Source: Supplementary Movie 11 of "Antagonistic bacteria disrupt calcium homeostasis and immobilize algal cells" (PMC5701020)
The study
The authors grow the bacterium Pseudomonas protegens with the green alga Chlamydomonas reinhardtii and test how the bacterium, and the cyclic lipopeptides it secretes (orfamides), affect algal cells. They also apply pure orfamide A to several other flagellate algae.

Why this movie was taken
It is part of a motility comparison across algal species. The alga here is Gonium pectorale (strain CCAP 32/4), a colony-forming, flagellated freshwater and wet-soil green alga of the order Volvocales. An 18 µl drop of culture (about 3 million per ml) was placed on a glass slide and 2 µl of orfamide A in medium was added to reach 35 µM. This is the recording after the addition; the methods give 30–60 s after. A separate movie shows the alga before treatment. Single-panel bright-field view, grey, with no fluorescent marker. The drop is deep, so many objects are out of focus. Scale bar 100 µm. No clock is printed and the frame interval is not stated.

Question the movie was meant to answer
What is the motility of this alga after exposure to orfamide A?

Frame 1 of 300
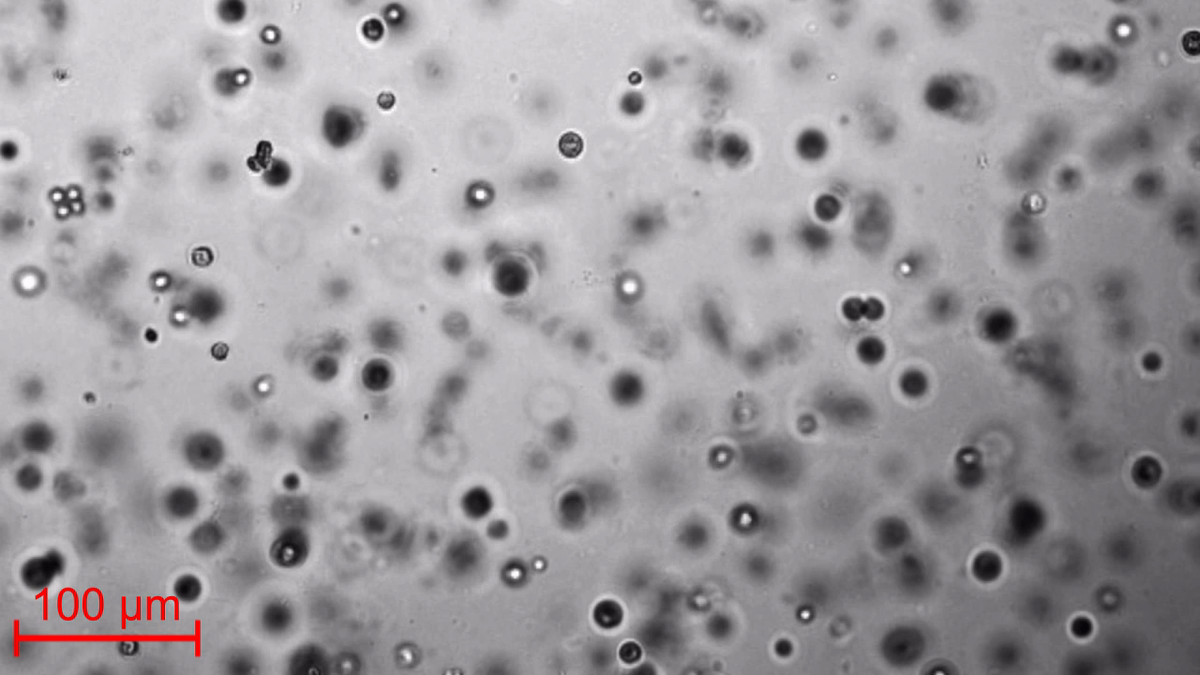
Gonium pectorale is a close colonial relative of Chlamydomonas. Typically 8 or 16 biflagellate cells sit in a flat plate held together by extracellular matrix, and the colony swims and turns toward light because its cells beat their flagella in a coordinated arrangement, with the outer cells spinning the plate (PMC7616084). Each beat depends on dynein motors in the axoneme, ATP, and calcium that enters across the plasma and flagellar membranes. Orfamide A is an amphiphilic cyclic lipopeptide, so it probably acts first at those membranes. In Chlamydomonas it raises cytosolic calcium and makes cells shed their flagella within about a minute (PMC11009677). The experiment asks whether Gonium still swims about half a minute after meeting 35 µM.

The algae are already exposed here, and they are spread through the depth of the drop mostly as separate round bodies roughly 10–20 µm across, with a few pairs, a three-cell clump and one neat group of four. Typical large plates are not evident among the sharply focused cells. The untreated recording also shows mostly single cells, with only an occasional small colony, so orfamide A need not have taken plates apart. Many cells keep smooth, round outlines, so wholesale lysis is not apparent. Flagella are too thin to resolve here, and one still frame cannot show whether cells are swimming, so motility remains open.

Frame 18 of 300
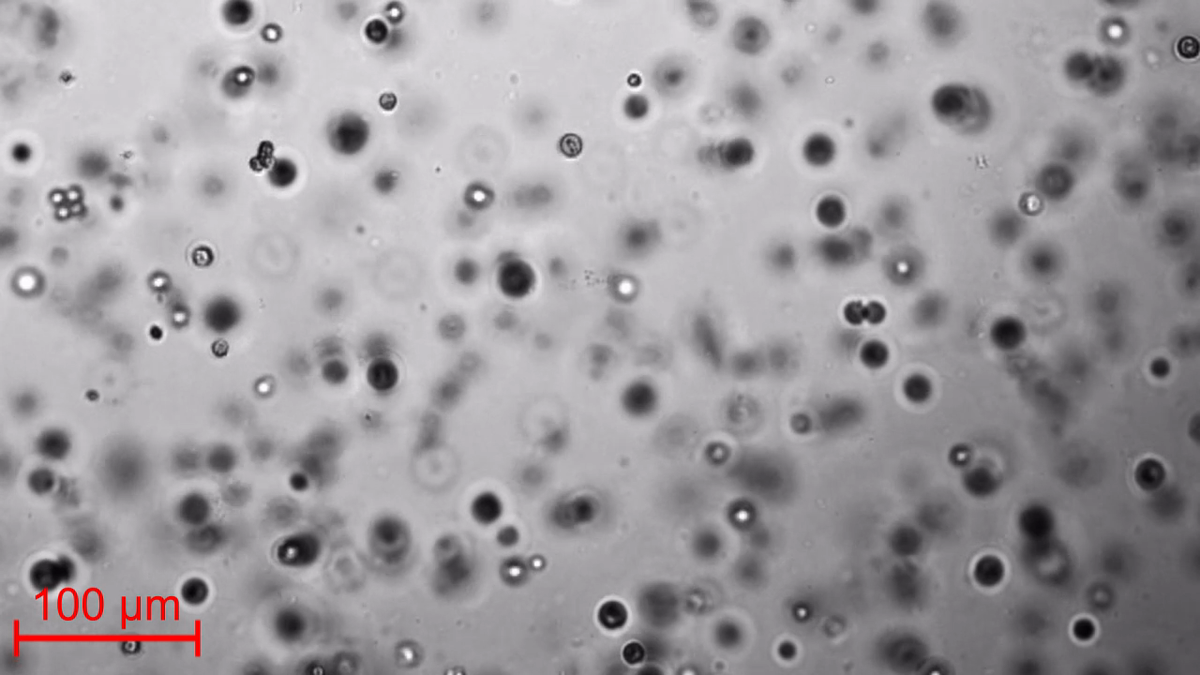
The algae show no clear sign of swimming over this interval; they are mostly being carried by the fluid. Most of the dark, out-of-focus cells shift together by roughly 4–10 µm in nearly the same direction, keeping their spacing. Swimmers would head in different directions at different speeds. Many cells in the focal plane, including the group of four, stay almost still, while several bright-centred ones slip slightly the opposite way. Such layering by depth fits slow circulation in the drop, probably from mixing or evaporation.

Some overlapping bodies separate, and a few blurred ones change outline. Cells at different depths sliding past each other, or clusters being turned by the flow, could explain this, though weak flagellar beating in the blurred layers is not excluded.

The pattern fits flagella that are lost or no longer driving propulsion, but it cannot say which. Sharply focused cells keep their outlines, so immobility does not seem to require lysis. Without the frame interval, speeds cannot be given.

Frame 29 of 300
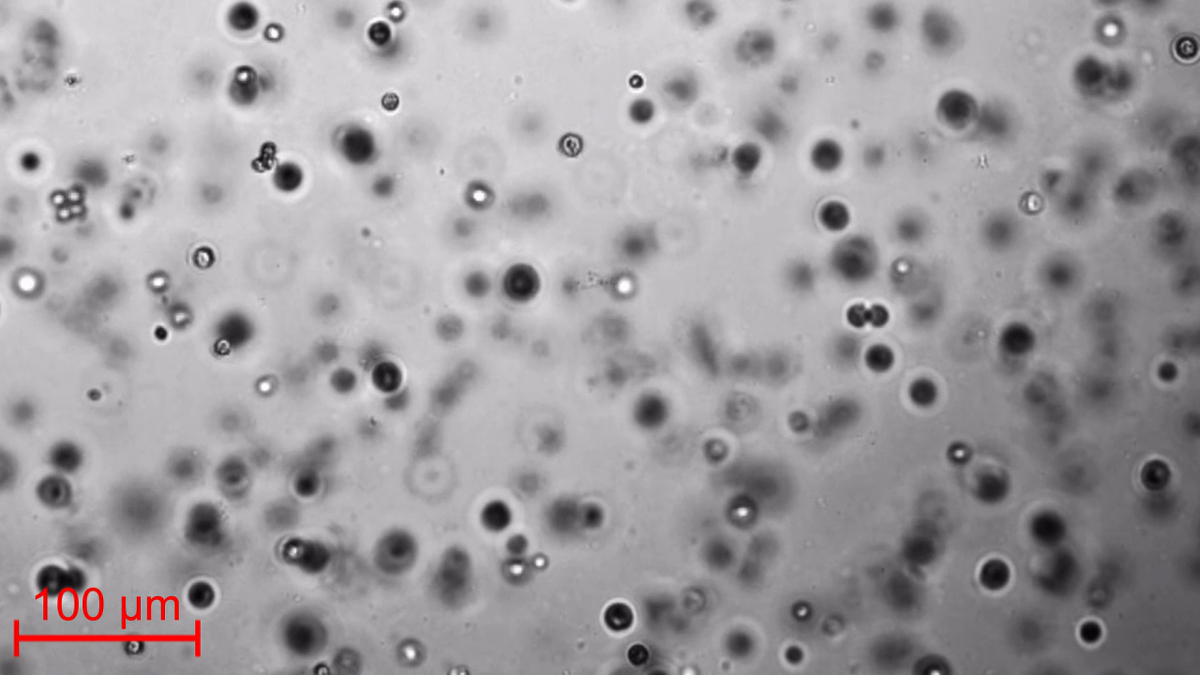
The algae still show no visible self-propulsion and ride the fluid as passive particles. Dark cells continue the same steady, shared drift: many shift about 3–10 µm, a few deeply blurred bodies travel about 17–24 µm, and many sharply focused cells move only 1–2 µm. Speeds that differ between depths are what sheared fluid imposes, and the fastest bodies keep closely similar headings; swimming cells would cut across these layers or change heading, and I can follow none that clearly does. In the untreated recording, by contrast, many cells trace curving and looping paths in all directions. The shear also explains why overlapping bodies pull apart without either cell swimming.

The joined pair, the small clump and the group of four keep their orientation as they shift or stay put. Coordinated beating would be expected to spin or propel such groups, so their flagella are probably absent or delivering no effective thrust. Orfamide A may do this through membrane disturbance and calcium entry, but neither is visible here. Weak twitching cannot be excluded, and the sharply focused cells remain outwardly intact.

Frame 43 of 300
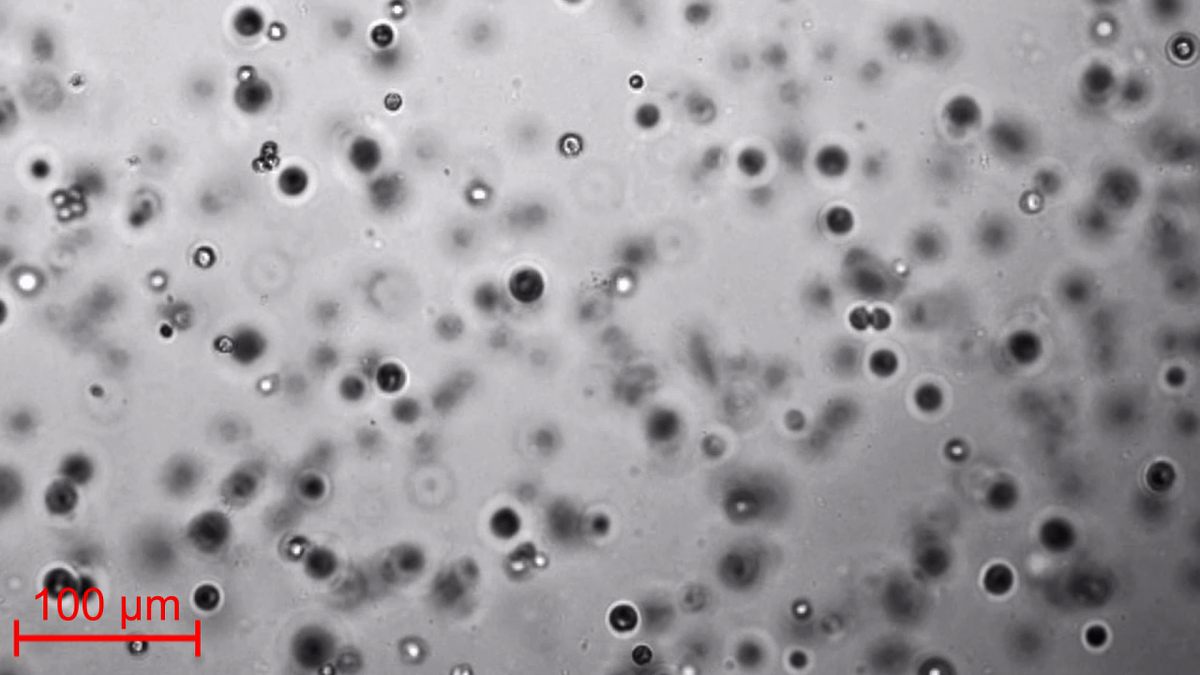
Most algae still behave as passive particles, so the loss of effective propulsion seems sustained across this interval. Moderately blurred cells keep sliding the same way by about 3–10 µm, sharply focused ones hardly move, and a few bright-centred cells slip slightly backward, so the depth-graded flow is continuing. The joined pair, the small clump and the group of four hold their arrangement without spinning, which argues against strong flagellar beating in them.

A few strongly blurred bodies are less simple. One travels roughly 20–25 µm at a fairly steady pace, on a steeper heading than neighbouring cells. It may sit in a faster layer of the circulation, or it may be a weak swimmer that still has working flagella; defocus hides which. Immobility is therefore well supported for the cells near focus, but not proven for every cell.

The focused cells show no new swelling or bursting, so thrust is missing while their outlines remain intact.

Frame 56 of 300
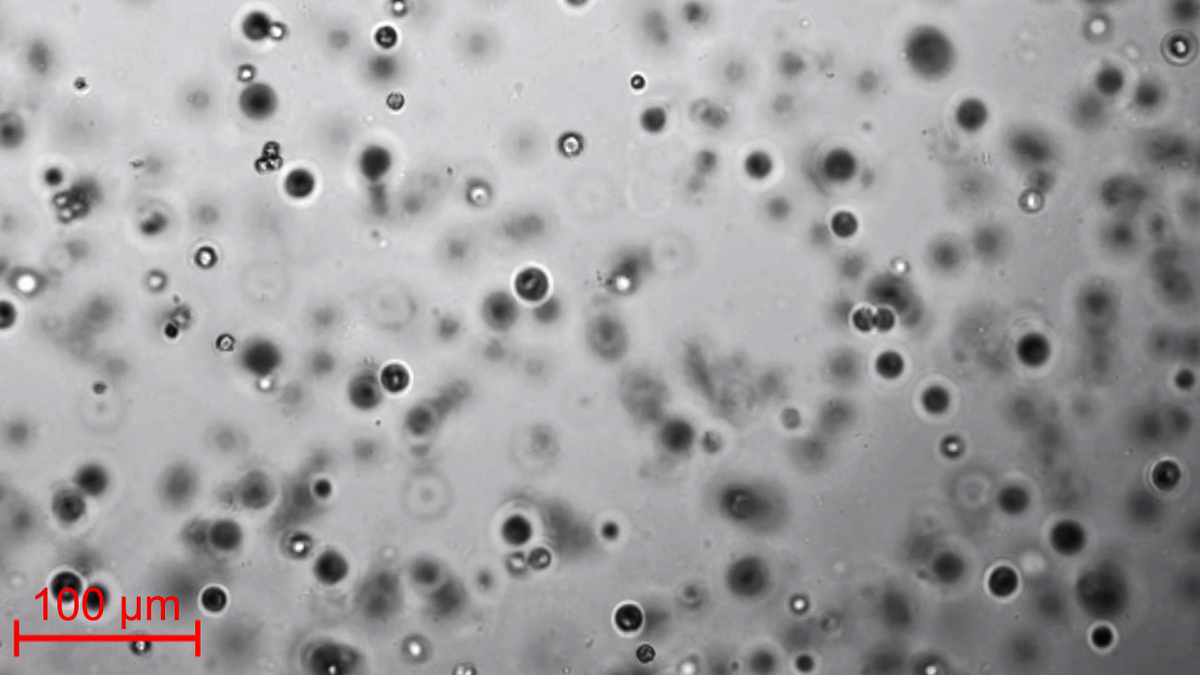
The algae show no recovery of swimming; the fluid still carries them. Moderately blurred cells move together by about 5–10 µm, the joined pair shifts only 2–3 µm, and several bright-centred cells slip slightly backward, so the depth-graded drift persists. The neat group of four and the joined pair keep their orientation, which suggests their flagella deliver no useful torque or thrust.

Some apparent rearrangements are probably passive too. One large dark cell slides off a fainter body behind it, as expected when layers move at different speeds. Elsewhere, two blurred bodies steadily come to overlap as one round, dark silhouette. They may be cells aligning at different depths or a small cluster turning edge to face; defocus cannot separate these, and slow turning would not by itself show beating.

Focused cells keep smooth outlines, so sustained loss of propulsion still comes without visible lysis. Whether orfamide A caused flagellar shedding or stalled beating remains unresolved.

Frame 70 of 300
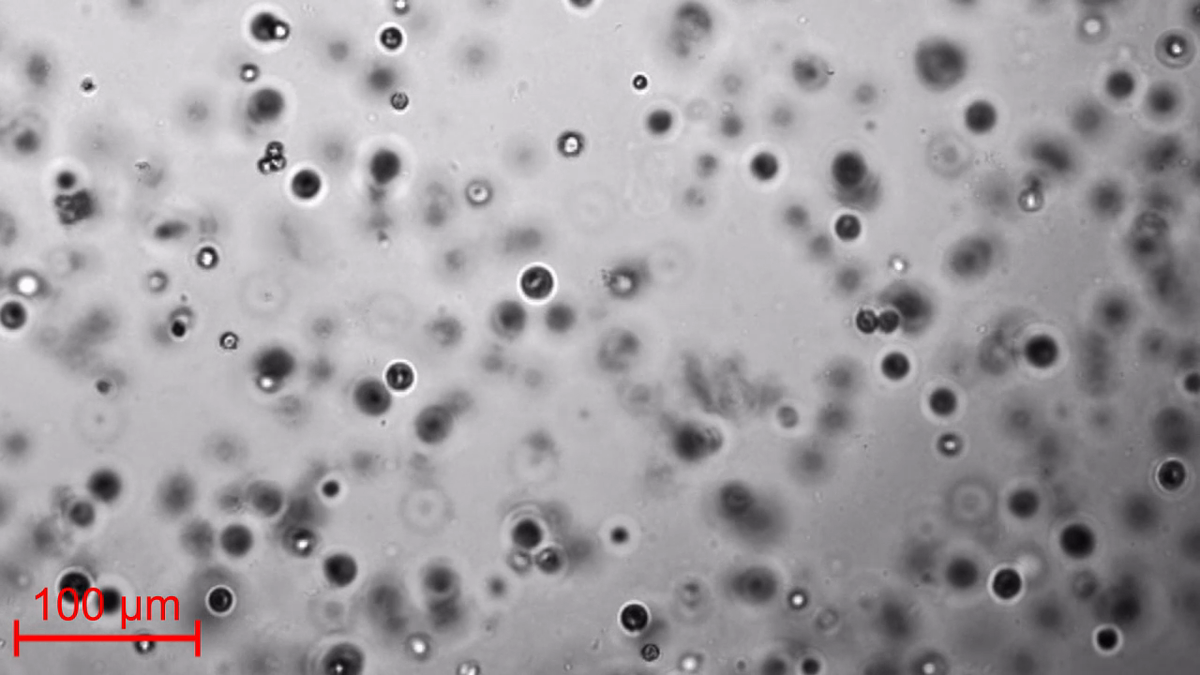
The algae still show no recovery of propulsion, and most new contacts and separations come from fluid layers sliding past one another. Moderately blurred cells advance together by about 4–9 µm, while the fastest deep bodies all veer onto a shallower heading by about 20° in unison, as particles in one changing current would. The joined pair and group of four shift only about 2 µm and keep their orientation. A blurred body sliding across the group of four hides part of its pattern, but its cells stay in place, so there is no sign of the torque that beating flagella would give.

Two blurred cells become one oval silhouette because one drifts steadily about 10 µm toward a nearly stationary neighbour. That favours overlap at different depths over active approach or adhesion. Elsewhere, a dark cell slides off a fainter body behind it without a burst of speed or a turn.

One exception among the crowded blurred cells is a body that moves roughly 8 µm against the main drift. A few neighbours in the same region creep the same way, so a return current is the likeliest explanation, though weak swimming is not excluded. Cells near focus remain outwardly intact, so impaired flagella without gross lysis remains the best reading, though the flagella themselves are unresolved.

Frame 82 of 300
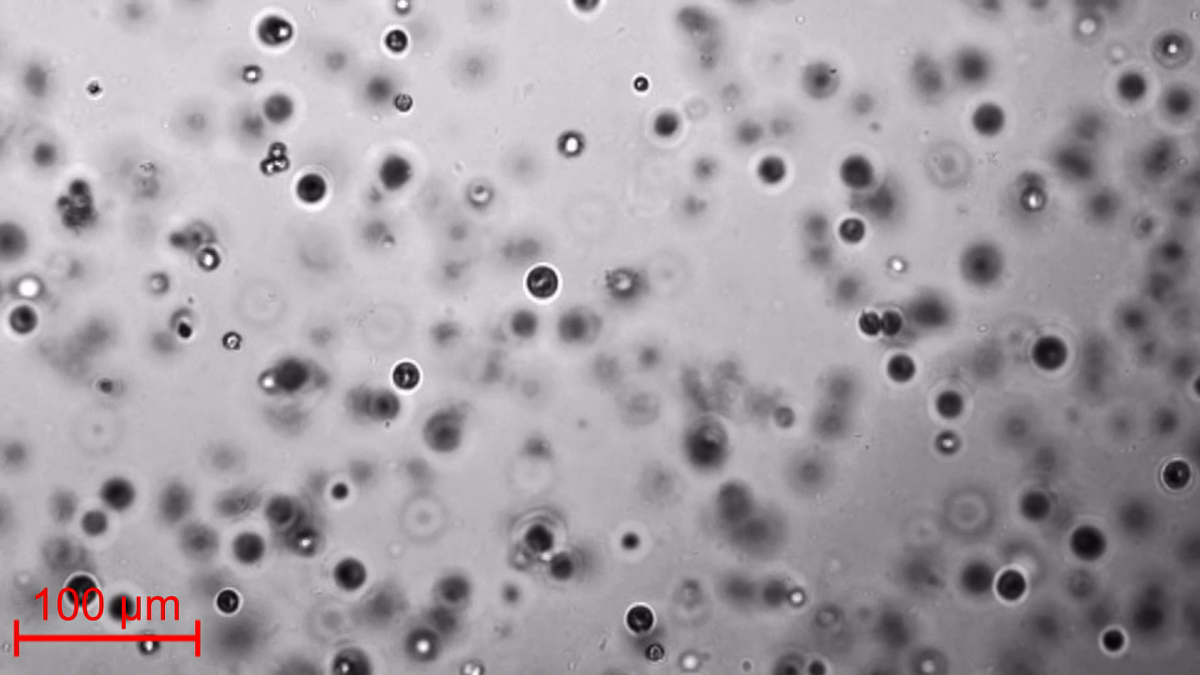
The algae remain without visible propulsion, and the fluid still sets their positions. Moderately blurred cells drift together by about 4–8 µm, while the joined pair and the group of four move only 1–2 µm and do not spin. A blurred body beside the pair slides about 12 µm past it, another sign that cells at different depths ride at different speeds.

One large, round silhouette steadily opens into two bodies about 25 µm apart, while an oval one becomes round as its parts line up. Opposite changes at such gradual rates favour cells crossing in projection over colonies breaking up or cells fusing, though a slowly turning cluster remains possible. A small dark cell also drifts about 8 µm onto the edge of the group of four while a blurred body still covers part of it. The drifting cell shows no burst of speed that would suggest active swimming, and the four cells beneath keep their places.

Focused cells still look intact, so loss of flagellar thrust persists without visible lysis; shedding and stalled beating remain indistinguishable.

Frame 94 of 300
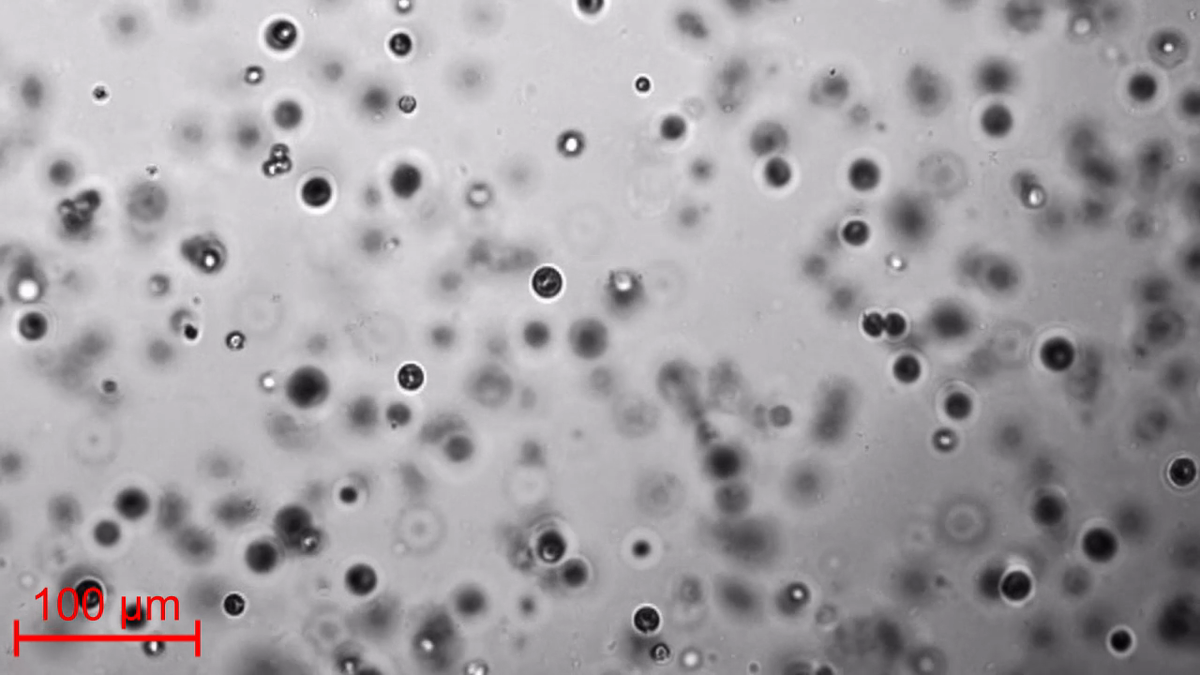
The algae still show no propulsion, and this interval strengthens the passive-flow reading for the deeply blurred cells that had been the weak point. Two strongly blurred bodies, one emerging from behind a dark cell and the other beside the joined pair, travel about 12–18 µm along similar slanting headings, without bursts. A shared, faster fluid layer explains this better than two independent swimmers, and makes that explanation more likely for the earlier steep-moving body, although weak beating remains possible.

The joined pair and group of four shift only 1–2 µm without spinning. A large round silhouette gradually separates into two unequal bodies, probably cells at different depths or a small cluster turning, rather than a colony coming apart. The group of four changes outline because the small dark cell slides about 10 µm along its edge while the blurred body behind it moves out the other side; its own cells hold their arrangement.

Cells near focus keep their smooth outlines, so lost thrust still does not require visible lysis.

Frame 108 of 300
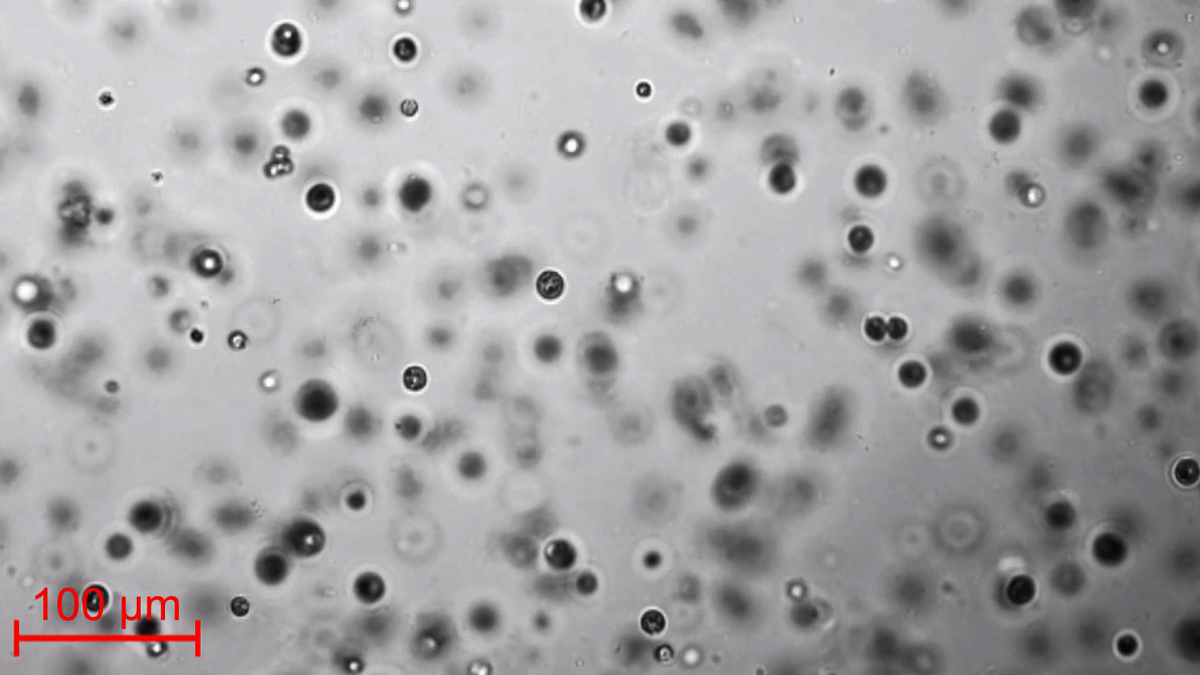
The algae still show no self-propulsion, and shear in the drop keeps rearranging them. A deeply blurred body beyond the joined pair advances steadily by about 20 µm along the shared drift, with no burst or turn. Ahead of it, a dark cell moves about 13 µm and leaves behind its faint, almost stationary neighbour, which the faster body then begins to overlap. This passing of partners fits cells riding in different layers better than attachment, colony formation or swimming. Two other blurred bodies similarly merge into one round silhouette.

The group of four and the joined pair barely move and do not spin. The small dark cell that had overlapped the group of four travels about 11 µm and now stands clear at its side, while another blurred body slides onto the opposite part. The four-cell pattern shows through in the same orientation, so these changes of outline are passing cells and not rolling.

Focused cells remain outwardly intact, so the lack of thrust continues without visible lysis.

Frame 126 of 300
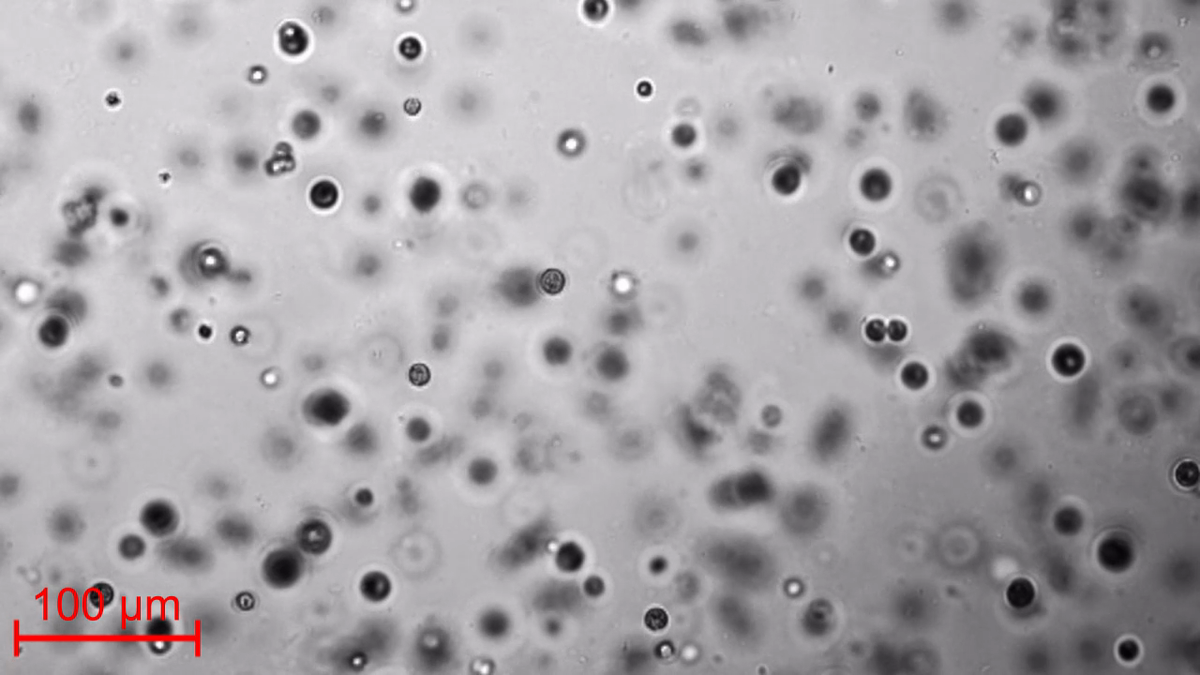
The algae still show no swimming, but the deep layers now suggest that some are clusters, probably colonies, being turned by the flow. A blurred elongated body about 40 µm long, beyond the joined pair, drifts roughly 15–20 µm while its tilted long axis gradually becomes almost upright. Shear slowly turns flat or elongated objects in this way, whereas Gonium's coordinated beating would more likely spin the plate and drive it forward. A many-lobed body of similar size enters at the edge of the field, so some multicellular groups probably persist despite the mostly single cells near focus. Other silhouettes open gradually into two or more parts; turning and overlap at different depths both remain possible.

The dark cell that crossed the group of four moves a further 8–9 µm away from it, and a large blurred body separates from its other side, which confirms that both were only lined up with it. The group is slightly less sharp but holds its orientation, as does the joined pair, and focused cells remain intact: thrust is still missing without visible lysis.

